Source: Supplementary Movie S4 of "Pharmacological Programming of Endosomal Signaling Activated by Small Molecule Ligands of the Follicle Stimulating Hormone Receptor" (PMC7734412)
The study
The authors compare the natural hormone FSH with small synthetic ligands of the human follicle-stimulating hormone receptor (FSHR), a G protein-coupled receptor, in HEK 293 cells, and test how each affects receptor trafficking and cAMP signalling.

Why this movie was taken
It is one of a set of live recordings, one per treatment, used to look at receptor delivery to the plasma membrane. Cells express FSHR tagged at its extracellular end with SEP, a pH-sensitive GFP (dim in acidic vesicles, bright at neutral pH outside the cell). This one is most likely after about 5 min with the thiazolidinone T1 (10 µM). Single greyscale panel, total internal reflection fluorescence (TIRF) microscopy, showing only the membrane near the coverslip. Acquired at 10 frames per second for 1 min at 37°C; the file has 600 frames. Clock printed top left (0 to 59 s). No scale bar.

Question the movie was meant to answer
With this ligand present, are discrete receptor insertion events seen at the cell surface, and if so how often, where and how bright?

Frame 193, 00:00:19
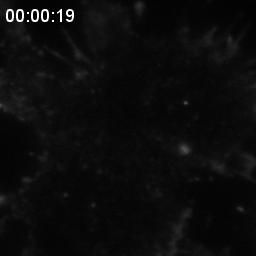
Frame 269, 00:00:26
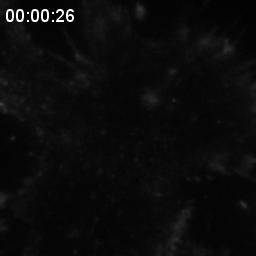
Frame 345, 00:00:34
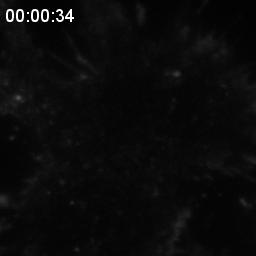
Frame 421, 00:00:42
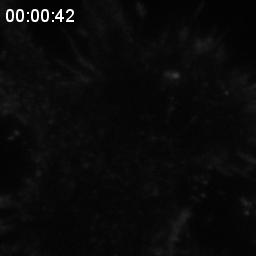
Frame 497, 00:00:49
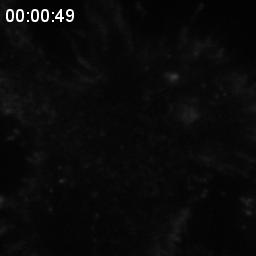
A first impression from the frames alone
One small zone receives SEP-FSHR flashes again and again for over 40 s, including one of the largest bursts. The sheets show spots at nearly the same place at about 15, 17, 26, 29 and 47 s, with a faint one in the last frame; a burst at about 10 s lies close by. Gaps range from 2 s to 18 s, which is too long for one carrier reopening. This would turn the summary's general grouping of sites into a specific long-lived delivery zone. Probable causes are exocyst- or microtubule-rich cortex, or a membrane area lying closer to the glass. The last spot and some weaker ones lack a shown spread, so not all need be fusions.

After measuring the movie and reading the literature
One membrane patch repeatedly receives recycled hormone receptors
In the one cell filmed with this FSH-receptor drug, a small membrane patch (1-2 micrometres wide) received 9 of 140 detected receptor-delivery flashes in a minute, probably more than its surroundings predict, but the flashes are scattered over the patch, the excess is not clear on the authors' own event marks, and hot spots of receptor delivery are already known.

Nine of 140 automatically detected receptor-delivery flashes in this one cell fall within 10 px of one point. What is missing comes first: no dye, endosome, tether or microtubule label, no test that flashes are fusions, and no second T1 control cell exists in the files. Two tests also went against the claim: the authors' own event boxes and a stricter detector do not make the zone significant.

The recurrence itself is real. Fitted onsets fall at about 9, 10, 15, 17, 18, 21, 26, 29, 43 and 47.5 s, with a genuine spot in the last two frames whose fate is unseen. Six inspected closely spread and fade; the 43 s one moves and hardly spreads, so may not be a fusion. The 26 s burst is the second brightest of the cell. Drift and repeated frames are excluded. The flashes are scattered far beyond fitting error, and truly same-spot repeats are not in excess, so this is a patch 1-2 um wide rather than a point. Its size is uncertain because Figures 3A and 6C give this cell scale bars differing two-fold.

Is the place favoured? Against a smoothed map of the cell's own events, corrected for searching everywhere and over five radii, most cuts give p=0.002-0.02, but the brightest events give 0.04-0.09, the stricter detector 0.08 and the authors' boxes 0.08-0.6. Injected flashes are not easier to find there and the membrane is dimmer there, which argues against, but does not exclude, closeness to the glass. About 34 of 40 sampled events elsewhere look like flash-and-spread.

Mild clustering occurs in four of five other movies, vehicle included, but a clear standout zone in none. T1 therefore cannot be named as the cause.

The paper plots these events: in Figures 3A and 6C this same cell has stacked boxes on this patch. Its text reports only number and brightness, and the supplements contain nothing on location. Hot spots of receptor exocytosis are already described for SEP-tagged beta-2 adrenergic and transferrin receptors in neurons, and for secretory cargo beside focal adhesions.

Judgement: recurrence seen; a locally favoured recycling area about even odds; several separate carriers inferred; cause untested. It is a modest, single-cell example of a known behaviour, worth one spatial analysis over the authors' full set of cells.

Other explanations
(1) Ordinary extreme of generally patchy recycling (about 38%). For: close-pair excess in 4 of 5 other movies including vehicle; authors' boxes and strict detector non-significant. Against: automatic p=0.002-0.02 over several cuts.
(2) Repeated partial release from one parked vesicle or endosome (about 7%). For: known for SEP-B2AR (PMC4217495); f153, 171, 290, 476 within about 9 px; f290 has a prior dim spot. Against: offsets well above fit error, signal returns close to baseline, gaps up to 14 s between zone events. May explain one or two pairs. A larger endosome emitting carriers nearby is not excluded and falls within the main explanation.
(3) Membrane nearer the glass (about 5%). Against: zone dimmer than average; but receptor density and height are confounded, so not excluded without a dye.
(4) Detection bias, drift, repeated frames: not supported; the injection test is small (16 in the zone).
(5) Moving dots rather than fusions: likely for f431 only; about 6 of 40 sampled events elsewhere are doubtful.

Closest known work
Nearest: PMC4217495 (opened): SEP-B2AR and TfR-SEP by TIRF in neurons; 12-19% of persistent events are followed by another at the same location, called a hot-spot of receptor exocytosis, non-random against a placement model, assigned to kiss-and-run. Same: SEP-tagged GPCR, TIRF, repeats beyond chance within about 1 um2. Differs: neurons and pairs from one retained vesicle; here one HEK cell, FSHR, about ten scattered events with return close to baseline. What is left as new is only that: a micrometre zone of repeated FSHR insertion in one cell.
PMC6605799 (opened): exocytosis hotspots near focal adhesions in HeLa, RAB6 and microtubules; biosynthetic cargo, not recycling receptor.
PMC3423385 (opened, passages only): GLUT4 fusion sites correlate with microtubules.
PMC5732320 (opened, passages only): same group's SEP-LHR puffs, counted and timed (1.46 s); no hot spots in the passages found.
PMC4571095 (abstract only): exocyst, SNAP23/25 in recycling TfR fusion.

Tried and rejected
Frame repetition (no near-duplicates; against the brief's 'about 300 distinct'); drift (0.3 px or less); better visibility in the zone (the first injection run crowded the zone and masked itself, recall 0.35 vs 0.76, so it was repeated uncrowded, 0.56 vs 0.66); retriggering in time (pairs under 3 s at 10 px: 13 observed, 13.4 expected); one-point source (scatter far above fit error; same-spot pairs within 5 px and over 10 s apart are not in excess, 19 vs 13.5, p=0.11). The first detector had a long baseline and stricter cuts and did not retain f102, f290 or f431; the second was written after seeing this, a possible bias, so both are reported.

